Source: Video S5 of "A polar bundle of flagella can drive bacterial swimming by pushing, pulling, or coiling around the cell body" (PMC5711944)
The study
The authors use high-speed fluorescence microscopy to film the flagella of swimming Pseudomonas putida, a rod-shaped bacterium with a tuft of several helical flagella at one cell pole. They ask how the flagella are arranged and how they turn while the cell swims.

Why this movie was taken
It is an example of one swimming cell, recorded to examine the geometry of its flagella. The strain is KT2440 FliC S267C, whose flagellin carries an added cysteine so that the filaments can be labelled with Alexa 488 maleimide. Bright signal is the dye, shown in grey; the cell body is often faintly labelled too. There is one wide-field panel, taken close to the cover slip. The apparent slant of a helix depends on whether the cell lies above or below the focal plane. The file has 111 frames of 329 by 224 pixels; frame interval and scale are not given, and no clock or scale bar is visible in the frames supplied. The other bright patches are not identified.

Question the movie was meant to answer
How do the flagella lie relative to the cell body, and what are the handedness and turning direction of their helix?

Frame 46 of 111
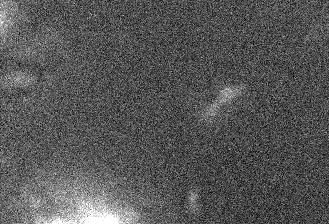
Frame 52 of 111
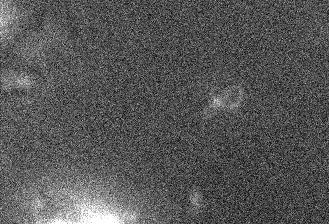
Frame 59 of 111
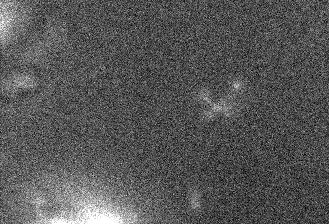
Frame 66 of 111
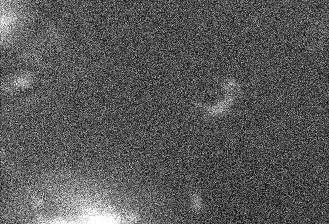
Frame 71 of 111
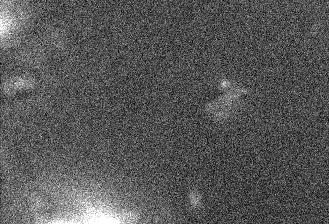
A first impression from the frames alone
Rotation falls to a slow, one-way roll rather than stopping, then resumes in the same direction. In the frames, figures that changed completely from frame to frame become nearly static (48, 51, 52, 54), then evolve continuously (57 to 71) with the curve moving toward the lower-left, and fast cycling returns by 73-76 with the same wave direction. A free cell is torque-free overall, so if all motors paused, the helix should show only random Brownian roll. A steady roll in the previous sense implies that some torque persists: some motors still run, all run at low speed, or the tuft is dragging under high load on glass. It therefore looks unlike a clean pause between swimming modes. Which of these applies is inference; the slowing itself is clear.

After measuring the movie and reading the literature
Wrapped flagella pause, loosen, then restart same way
In one pause of one swimming soil bacterium, the flagella coiled around its body almost stop and open into a loop, shift round by less than half a turn in the former direction, mostly in one short step, and then speed up again.

The test against the claim comes first. The first reader saw a steady one-way roll in frames 47-73. In short windows, the wave in the tuft has no preferred direction in frames 47-56 (share toward the lower left 0.49-0.53), although the same test on fast rotation never fell below 0.72. One version of it even leans the opposite way in 50-56. The steady roll is therefore not supported. This is one event in one cell.

What is seen is still clear. A Pseudomonas putida cell swims with its flagella wrapped around the body. The helical wave has a period of 3.5 frames, then about 25, then 4.0; the cell nearly halts. The tuft doubles in width and opens into a loop at its leading end before tightening again. In frames 50-68 the phase advances by about 0.4 of a turn. The clearest motion is a step at 56-60, in the same direction as the later fast rotation. Neighbouring frames on either side of it are as alike as noise permits. In 60-68 only the trailing half keeps that direction. The restart from frame 68 is a directed ramp, too slow to be an alias. That the direction was also the same before the pause is likely but weaker (shuffle p 0.055).

The cause is untested. Brownian roll of a rigid cell should give 0.03-0.07 turn, on assumed drag and frame rate. A planar simulation of a coil that widens, tilts and shifts without rolling reached the observed phase change in 0.4% of runs. Both favour some torque during part of the pause, but a coil opening in three dimensions was not simulated.

The loop matters. Supplementary Fig. S3 shows almost the same ring shortly after the motors of a wrapped cell switch to counterclockwise, on the way to pushing; Fig. 4 and Video S11 show a similar loop. Here the cell rewraps instead. An aborted attempt to unwrap is a live rival, as is simple slackening.

The paper says that stops interrupt all three swimming modes and that longer ones halt the body and loosen the bundle. Pushers do this in S6 and S7. The movie itself is used for handedness only. Of five other movies, none shows the same wrapped pause, but only part of S4 was a fair test; my stop detector failed its controls.

I conclude that this is a wrapped-mode case of the stops the authors describe. The new detail is an uneven, partly one-way shift and rewrapping. A marked cell body and many events would tell torque from slack.

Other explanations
1. Passive loosening, mimicking phase. For: the largest step coincides with a shape change; no direction in 47-56. Against: the no-roll simulation rarely reproduces it, but it was planar, with chosen ranges, not full 3D. 0.3 as main source of core creep.
2. Aborted unwrapping: brief opposite rotation opens a loop near the hook, then the old sense returns. For: the ring with crossing strands at the leading end in 50-56 closely resembles Fig. S3 D, drawn just after a CW-to-CCW switch, Fig. 4 and S11 frame 469; the wave leans the opposite way in 50-56 (0.26, opposite-tail p about 0.02, uncorrected for five windows). Against: the lean weakens to 0.37-0.46 without tracking, phase there advances in the old sense, and no stroke follows. 0.25.
3. Some motors running, or all slowly, throughout. For: pooled one-way core and trailing-half direction in 60-68. Against: two near-still stretches, no direction in 47-56. 0.25.
4. Drag on glass. For: near the cover slip. Against: no sign of tearing free. 0.1, untested.
5. Brownian roll of a rigid cell: below 0.05; loosened single filaments could move more.
6. Repeated frames or stage jump: excluded.
Rivals 1 to 5 can act together.

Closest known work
Nearest: PMC5711944 (source, opened). Same: stops in all three modes with halted body and bundle disassembly. Left as new: one wrapped-mode example measured, with stepwise one-way phase and rewrapping.
PMC9021275 (passages opened): model in which a pause relaxes the wrapped flagellum, followed by push. Differs: here wrapping resumes.
PMC9198570 (passages opened): Rhodobacter sphaeroides stops, motor locked without drift, filament changes form, restarts. Differs: single flagellum, not wrapped.
PMC9765564 (passages opened): P. putida stator mutants; mentions stops between runs; no creep in the passages read.
PMC13188907 (search result only, not opened): Pseudomonas aeruginosa pauses in agar with swinging filaments.

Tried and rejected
Against my first reading: I had called the creep same-sense throughout; short-window tests found no direction in 47-56 and a mixed result in 60-68, so that is withdrawn. The shuffle maximum of 0.78 (500 shuffles) rose to 0.80-0.82 with 1000; the lowest core value, 0.80 at one axis angle, lies inside that range. The stop detector failed its positive controls: S5 z 1.0, S7 z 0.9, S4 (no pause seen) z 2.3; its S13 negative (also) is discarded. S6 phase during stops drifts both ways in a moving centroid frame, not used as a repeat. Splices and stage jump rejected. No frame rate or scale is given, so no hertz. Not runnable: body marker, mutants, recording away from glass.

